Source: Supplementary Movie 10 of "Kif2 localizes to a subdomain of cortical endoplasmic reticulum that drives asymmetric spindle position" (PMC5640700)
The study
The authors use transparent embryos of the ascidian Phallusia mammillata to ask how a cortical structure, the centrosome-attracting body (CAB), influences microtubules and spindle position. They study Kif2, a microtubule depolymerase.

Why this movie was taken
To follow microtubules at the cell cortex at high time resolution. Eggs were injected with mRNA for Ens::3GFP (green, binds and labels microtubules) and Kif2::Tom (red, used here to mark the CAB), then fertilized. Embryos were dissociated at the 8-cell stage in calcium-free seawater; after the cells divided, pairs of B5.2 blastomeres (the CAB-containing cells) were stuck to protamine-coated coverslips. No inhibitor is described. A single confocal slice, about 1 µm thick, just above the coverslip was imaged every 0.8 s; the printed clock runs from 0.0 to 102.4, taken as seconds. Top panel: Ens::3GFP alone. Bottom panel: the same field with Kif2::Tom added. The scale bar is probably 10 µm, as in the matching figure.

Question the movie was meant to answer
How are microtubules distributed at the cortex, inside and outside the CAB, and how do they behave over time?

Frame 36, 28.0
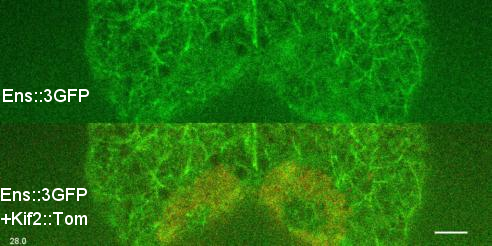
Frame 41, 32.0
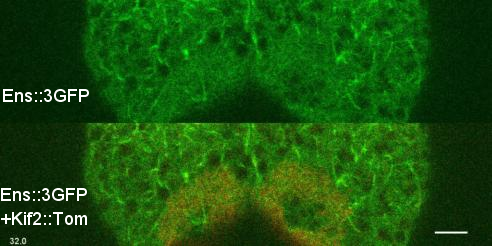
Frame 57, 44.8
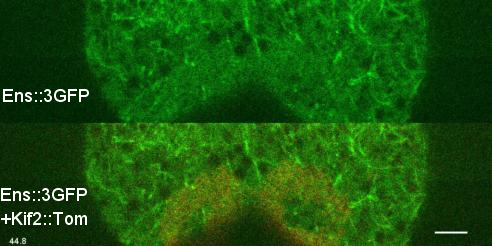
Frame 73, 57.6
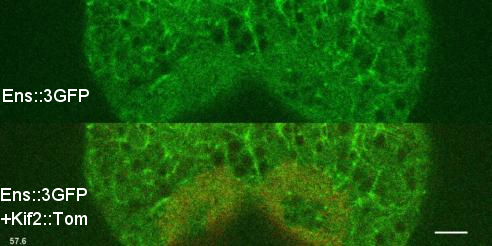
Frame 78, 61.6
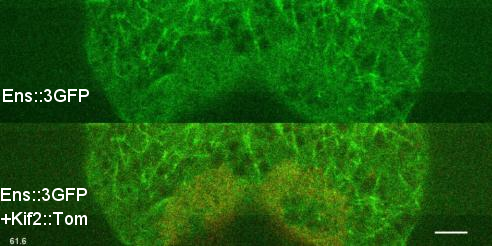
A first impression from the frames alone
A hazy Ens-bright patch returns over the Kif2-rich zone whenever the slice is shallow. Seen: at clock 28.0, 90.4 and 99.2 (less clearly at 28.8 and 80.0), a diffuse Ens::3GFP patch without resolvable filaments lies at nearly the same place on the right CAB. It is weak or absent in neighbouring deeper slices. The notes treat CAB haze as uniform unbound probe. Inference: the patch could be many short, unresolved microtubules or Ens on another cortical structure very close to the membrane. If so, the CAB would hold short microtubules rather than few, as expected if Kif2 trims them. Dull alternatives are closer glass contact, thicker cytoplasm in the slice, or overlap of the background brightening.

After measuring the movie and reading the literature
Bright CAB patch is probably slice geometry
In one cell, one spot on the centrosome-attracting body keeps its green brightness when the focal slice slips toward the glass while its surroundings dim, which may simply mean that it lies closer to the glass; hidden short microtubules are not needed to explain it but are not excluded.

No test that would settle the cause can be run here: there is no z-stack, contact image, free-GFP control or microtubule depolymerization of this preparation. What follows concerns one of two centrosome-attracting bodies (CABs) in one cell pair.

The patch is real. It sits at one place in the right Kif2 zone, about 3 µm across, and survives background subtraction against its immediate surroundings (75 against 47 at frame 101). It passes threshold in 11 of 11 focus excursions, but in five of them, including all three early ones, in only a single frame. It has no matching patch in the left CAB.

The description needs correcting. The patch does not light up. Its brightness is the same in shallow and deep slices (0.98), while the CAB around it falls to 0.76. The surroundings change.

Focus wanders, with jumps inside frames. The simplest reading is that a small area lies lower on the glass and stays inside the slice when neighbouring cortex partly leaves it. Kif2 is not lost there either (1.04), and late in the movie red rises relative to its ring (1.16). The paper says the CAB protrudes and curves away from the coverslip.

Several measurements do not favour this reading. The green-to-red change over all late frames, 1.22 (1.17-1.27), is slightly below the 1.29 predicted. Between frames 30 and 80 red does not separate it from a green-only structure, and strong leak of green into red would remove the late red support too. The patch does not narrow in shallower slices, as a rounded bump should. The excess scales with the background haze, which is not even across the field, so reflection beneath the cell is a serious rival.

Short microtubules are not required, because the patch never exceeds its deep-slice level. Its fine texture matches featureless CAB haze and not a filament area. That test sees resolved filaments only; a dense mat remains possible.

The paper does not mention the patch in the passages read, and Fig. 5a shows even haze. Fig. 2b shows the CAB edge-on, and Fig. 4, Movie 9 and Supplementary Fig. 6 carry no microtubule label. No opened movie could test repetition. The nearest warning is PMC11520962, where a faint tubulin patch in the egg cortex resolved into bundles.

Verdict: a true image feature in one CAB, more likely focus and contact than biology. It gives no evidence against sparse resolvable microtubules in the CAB.

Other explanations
1. Coverslip reflection or haze varying beneath the cell (about 20%). For: background rises in both channels together (r 0.95) and the excess scales with it (0.52 per level); haze is not even across the field, the left outside region being 7-9 levels below the right one in shallow frames. Against: the notch between cells matches the subtracted level (-0.6 to +0.7); 7-9 levels is smaller than the 20-35 excess. A fringe under the cell is untested.

2. Short unresolved microtubules or Ens on a cortical structure (about 13%). For: smooth, green-biased early and in frames 30-80, fixed width, microtubules end near its edge in frames 100-114. Against: it never exceeds its deep-slice level; fine texture (SD 4.5, lag-1 correlation 0.00) equals the ring (4.5, 0.09) while a filament area gives 7.5 and 0.62. That positive control covers resolved filaments only, so a dense mat is not excluded.

3. Local organelle-poor or ER-rich cytoplasm (about 10%). For: inside the Kif2/ER zone. Against: the rest of that zone dims. No ER label here.

4. Noise, split frames or background bands (about 2%). Against: persists after row-wise subtraction and exclusion of split frames.

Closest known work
Nearest opened: PMC5640700 (passages): same movie; few microtubules in the CAB, Kif2 on its cortical ER, CAB protrusion. Left as new: only the unreported fact that one spot in one CAB stays bright in shallow slices, probably a focus effect.
PMC11520962 (opened, passages): in Ciona eggs a faint posterior-cortex tubulin patch resolves into thick parallel microtubules with a better staining reagent. Shows haze can hide filaments; differs in species, stage and fixed staining.
PMC8691831 (opened, passages): CAB and cell geometry; the passages do not bear on the patch.
PMC5830320 (abstract opening only): CAB-like structure in Oikopleura.
Searches, titles and openings only: no report of short microtubules in the interphase CAB.

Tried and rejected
Unmixing red by assumed leaks of 0-35%: true leak unknown; high-pass slope 0.32-0.34 may include compression. A check's depth bins included focus-jump frames; redone in a check. A check's 'rest of right CAB' mask included scale-bar pixels, so its ratios and the rho of 0.70 are dropped in favour of local rings. Narrowing with depth as a test of a bump: not seen. Search for the strongest gain elsewhere: right result fell on the scale bar and is void; left result was the CAB's outer end at the cell edge (164,112), 14 levels, not a matching patch. Movie 11 spread measure: not comparable. A check returned nothing.

